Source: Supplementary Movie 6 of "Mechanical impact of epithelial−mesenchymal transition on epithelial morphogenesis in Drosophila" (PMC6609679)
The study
The authors use live imaging, laser cuts and computer modelling to study how cells entering epithelial-mesenchymal transition (EMT) affect the tissue around them, in leg discs and in the mesoderm of the early embryo.

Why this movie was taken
It follows myosin II and cell outlines together in single mesoderm cells of a living embryo during mesoderm invagination. The embryo carries sqhKI[eGFP], a knock-in tag on myosin II (green), and PH-mCherry, a membrane marker (magenta). Top panel: apical (ventral) view, membrane only, with one followed cell outlined in white. Middle: transversal view, both channels. Bottom: the same transversal view, myosin II only. There are 9 frames; no clock is printed and the frame interval is not stated. The scale bar is unlabelled; the matching figure panel uses 10 µm.

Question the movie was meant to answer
How do the followed cell's shape and the distribution of myosin II within it change over time, if at all?

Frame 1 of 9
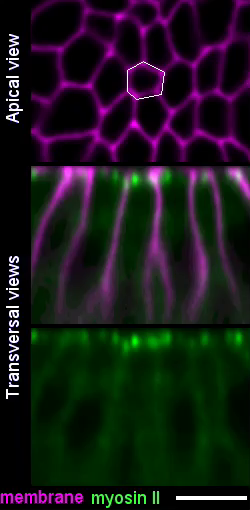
These are prospective mesoderm cells on the ventral side of a Drosophila embryo, a single sheet of tall columnar cells joined near their apices by adherens junctions. Earlier work shows that Twist and Snail, acting through Fog signalling, RhoGEF2 and Rho kinase, activate myosin II on the apical actin cortex. Pulses of contraction there shrink the apices, and because the junctions link the cells, the sheet bends and folds inward before the cells undergo EMT. Apical constriction may not be the only force, since tension along the apical-basal axis could also pull the surface inward. Following membrane and myosin II in one cell can test whether myosin stays apical or also builds up deeper.

Apical constriction has probably already begun, though unevenly. The followed cell has a small polygonal apex, about 5 µm wide if the bar is 10 µm, while several neighbours are much broader. In section, myosin II is concentrated in bright apical clusters, strongest over the central cells, with some lying between the lateral membranes, as expected of a medial-apical pool. Deeper down it is only faint and diffuse, with no distinct lateral cable, and it is excluded from dark ovals that are probably nuclei. The apical surface is still nearly flat, so constriction has not yet produced a furrow here.

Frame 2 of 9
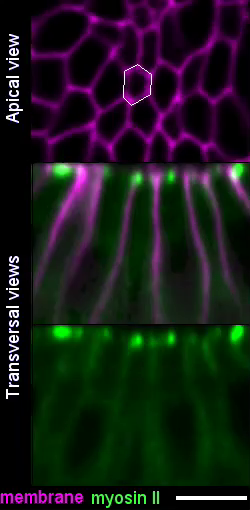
The followed cell is constricting its apex, mainly along one axis: it narrows from about 5 to 4 µm across while its length stays the same or grows slightly, so apical area falls by roughly a fifth. Earlier work shows that mesoderm apices shrink more across the ventral midline than along the embryo, where the tissue resists shortening (PMC7054018). If the section cuts across the midline, this cell fits that pattern.

Apical myosin II brightens strongly over cells flanking the centre, while the total over the central cells hardly changes and the number of clusters stays about the same. Contractility is therefore rising unevenly, as expected of pulses that are not synchronised between cells, although a slight shift of the section could also change which clusters appear. The central apices lie about 1 µm deeper than the flanking ones, perhaps the first hint of a dip.

Along the lateral membranes, myosin is traced only as faint thin lines, far weaker than at the apex, so there is no clear apical-basal cable yet.

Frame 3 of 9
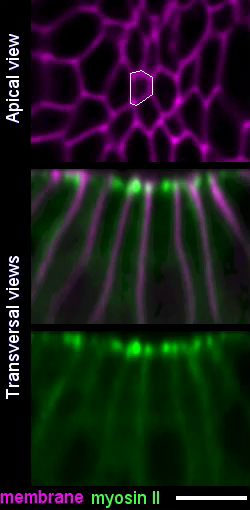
The followed cell keeps constricting its apex, now along both axes: it narrows from about 4 to 3 µm and shortens from nearly 6 to about 5 µm, losing roughly a quarter to 30% of its area. Neighbours on both sides also narrow, so constriction is shared across the sheet.

The tissue has begun to bend. The central apices lie about 1.5 µm deeper than those at the flanks, and the lateral membranes fan out below them, making the cells wedge-shaped. This supports the earlier hint of a dip.

Apical myosin II is now strongest over the central cells, in a row following the curved surface, while the flanking clusters that were brightest have dimmed. Those were probably transient pulses, or the section has shifted slightly.

Myosin II also now traces the lateral membranes as fairly continuous lines running well below the apex. It remains much weaker than the apical pool, and its presence alone does not show that it pulls the surface inward.

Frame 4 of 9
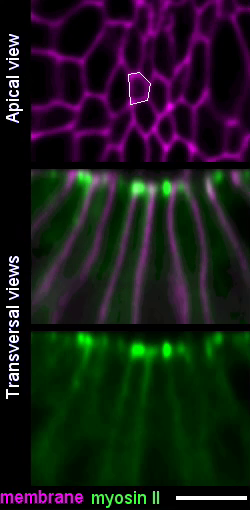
The followed cell constricts more slowly over this interval: its width holds near 3 µm, its length shortens slightly, and apical area falls by roughly a seventh. It keeps the earlier narrowing, as expected of the ratchet-like constriction known from other work, in which pulses alternate with stabilised shape (PMC7054018). At this sampling, a true pause is hard to distinguish from noise.

Bending slows too. The central apices lie about 1.7 µm below the flanks, barely deeper than before, so the cell and the sheet move little together.

Apical myosin II has condensed into two compact foci over the central cells, with fewer small spots between them. A flanking cluster has brightened again, which fits pulsing, although a shift of section remains possible.

Myosin II strengthens along one central lateral membrane: a thin line below the apical foci is now about half again as bright over its upper 5 µm. Other membranes gain or lose signal, so the rise is local, and the line is still far weaker than the apical pool. It comes without a clear deepening of the dip.

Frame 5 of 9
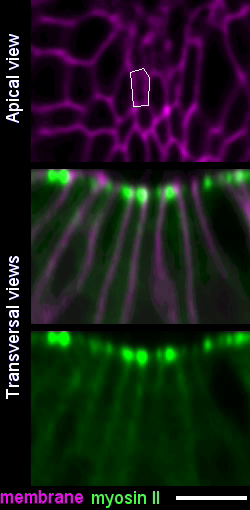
The furrow deepens clearly although the followed cell loses no apical area. The central apices now lie about 2.5 µm below the flanks, up from 1.7, and the lateral membranes still converge on them.

The followed cell changes shape instead: it narrows slightly, from about 3.1 to 2.7 µm, and lengthens from about 4.7 to 5.4 µm, so its area holds or rises by perhaps a tenth, close to tracing error. Linked neighbours contracting along the embryo's axis probably stretch it that way, while its own cortex and the ratchet limit widening across the midline.

Apical myosin II now forms a chain of foci along the curved surface, with three bright ones over the central cells, and its total along the surface has clearly risen. A strong flanking cluster marks contractility outside the dip too, unless the section has shifted.

The central lateral myosin line becomes fainter and patchier. Apical-basal pulling could help deepen the dip, but no rise in lateral myosin accompanies it here.

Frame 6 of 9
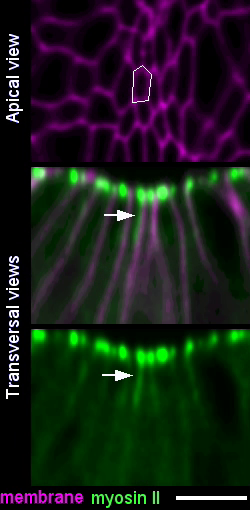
Myosin II now builds up along the side of a central cell. A distinct line runs from an apical focus about 6 µm down beside the lateral membrane, where the arrow points; only a thinner, patchy trace lay along a central membrane before, roughly half as bright. It is still much dimmer than the apical pool, and only weaker lines follow nearby membranes, so the rise is local. Matching the membrane pattern between the two views places the line inside the followed cell, close to one lateral edge. Such a line could shorten the cell's axis and pull its apex inward, an apical-basal force adding to constriction. Its straightness fits tension but does not prove it.

The followed cell barely changes its outline, so the lateral signal strengthens without a matching burst of apical shrinkage. The dip deepens modestly, to about 3 µm. Three central apical foci now sit closer together over converging membranes, probably because the apices between them have narrowed. Bright flanking clusters remain, and more spots fill the surface between them and the centre, so the apical pool is still growing.

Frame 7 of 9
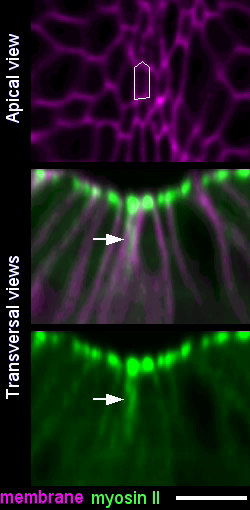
Myosin II now forms a stronger, longer apical-basal line in the central cell, brightening by about half and extending from roughly 6-7 to 9-10 µm below the apex. Because it persists and grows from the same apical focus, a chance section shift becomes a less likely explanation. It runs between closely spaced lateral membranes, so it probably belongs to the cortex of a very narrow cell, and its position again fits the followed cell, although the views match less clearly here.

That cell's apical outline shrinks by less than a tenth: it narrows slightly and straightens while its length stays near 5.3 µm. Apical myosin II concentrates into two large foci, the brighter one directly above the lateral line, and the apical pool as a whole is brighter than before.

The furrow deepens from about 3 to 4 µm below the flanks. Deepening thus accompanies the stronger lateral line while this cell's apex hardly shrinks, which fits apical-basal pulling. Apical myosin rises as well, so neighbours' apical contraction could equally do the work, and the line looks slightly wavy, so tension cannot be read from its shape.

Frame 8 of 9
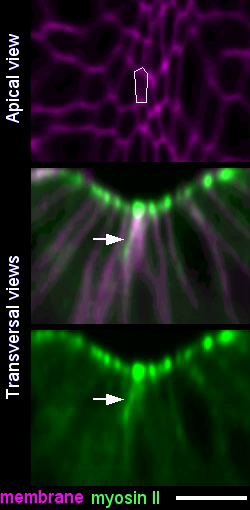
The central cells draw their apices tightly together as the furrow deepens from about 4 to 5 µm below the flanks. The two large apical myosin II foci give way to one dominant focus with smaller neighbours, and the lateral membranes just below it bunch into a single bright stalk. The foci probably merged as the apices between them narrowed, though one could have dimmed or left the section.

The followed cell constricts again, from about 2.1 to 1.8 µm wide and from 5.3 to 5 µm long, losing about a quarter of its apical area and remaining elongated.

Lateral myosin II persists at about the same brightness. Its upper part is broader, merging with the membrane stalk, while lower down it slants along one side of the stalk; the bright stretch ends about 8 µm down, a little shallower than before, with a faint tail below. The membrane pattern still places it in the followed cell. Its persistence for a third frame argues against a brief pulse. An apical-basal cable sustained while the surface sinks could add inward pull, but apical constriction also resumes, so their contributions cannot be separated here.

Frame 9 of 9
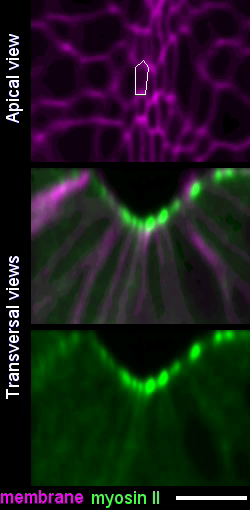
The furrow sinks more between these two frames than in any earlier interval, from about 5 to 7 µm below the flanks, while the followed cell barely changes at about 1.8 by 4.8 µm. The dip therefore deepens without further shrinkage of this apex, probably through force from linked neighbours and the bending of the whole sheet. Tilted lateral membranes suggest that flanking cells are being drawn toward the midline. Their broad outlines do not show relaxed apices, because the membrane pattern indicates that the surface view now cuts them nearly 10 µm below their surface.

The apical-basal myosin II line has largely gone, leaving only faint, diffuse traces. The membrane pattern shows the section still passing through the followed cell about 3 µm below its apex, where the line had been bright, so the line has probably disassembled, although a deeper part could have leaned out of the section. The apical pool also weakens, by roughly a third, but persists as a chain of foci along the furrow floor.

Across the movie, the followed apex narrows strongly and becomes elongated. Myosin II stays mainly apical, with a strong lateral line in frames 6 to 8 preceding and accompanying the deepening. That timing fits a transient inward pull but does not prove one.

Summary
Mesoderm cells fold inward because apical myosin II shrinks their apices while junctions link them, so shrinkage in many cells bends the sheet. Times are frame numbers, since no interval is given, and sizes assume a 10 µm bar. In frame 1 the surface was nearly flat, with myosin II in scattered apical clusters and only diffuse signal deeper. Through frame 3 the followed cell and its neighbours constricted, and the central apices sank about 1.5 µm. From frame 4 to 7 this cell kept nearly the same area and elongated while the dip deepened from about 1.7 to nearly 4 µm. Apical myosin II rose severalfold to a peak in frame 7, then fell. A thin, weak lateral line in frames 3–5 was followed by a distinct apical-basal line in frame 6; it was strong in frames 7 and 8 and had largely gone by frame 9, when the furrow reached about 7 µm. The line could add inward pull, but no force was measured here. Other work credits lateral myosin with helping the furrow invaginate (PMC8896829), while some finds apical contraction sufficient to form it (PMC9187723).

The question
Yes, both change. The followed apex narrows from about 5 to 1.8 µm while its length falls only from about 5.4 to 4.8 µm, so it loses roughly two thirds of its area and becomes elongated, mostly in frames 1–4 and again from 7 to 8. Myosin II stays mainly apical, where it increases and concentrates into larger foci, and an additional apical-basal line is clear in frames 6–8, then fades in frame 9. Matching membranes between the views places the line in the followed cell in frames 6 and 8, less certainly in 7, and shows the section still cutting that cell in frame 9, so the loss is probably real. The outlines seem to be cut about 3 µm below the surface, perhaps deeper in frames 7–8, so true apices may differ. Whole-cell height is not shown.

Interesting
First, the furrow deepens while the followed apex hardly shrinks (frames 4–7 and 8–9). Neighbours, or forces along the cell axis, may do the work; the lateral line is strong for only part of that time. I am fairly sure of the mismatch in this cell, not of its cause. Tracking many cells in 3D, with lateral or apical laser cuts, would test it.

Second, the lateral line is strong in one central cell, starts beneath a bright apical focus, and is faint or absent in most others (frames 6–8). Cells may build such lines asynchronously, perhaps when apical myosin passes a threshold. Confidence is low to moderate with one section. Volumetric imaging and local optogenetic Rho activation or inhibition would test it.

Third, strong apical clusters come and go over flanking cells (frames 2, 4 and 5), while outlines there stay broad through frame 6. These pulses may fail to be stabilised, or central pull may stretch those cells. Confidence is low, because sections may shift and the last frame's outlines cut flanking cells far below their apices. Faster imaging with tracked apical areas would distinguish these.

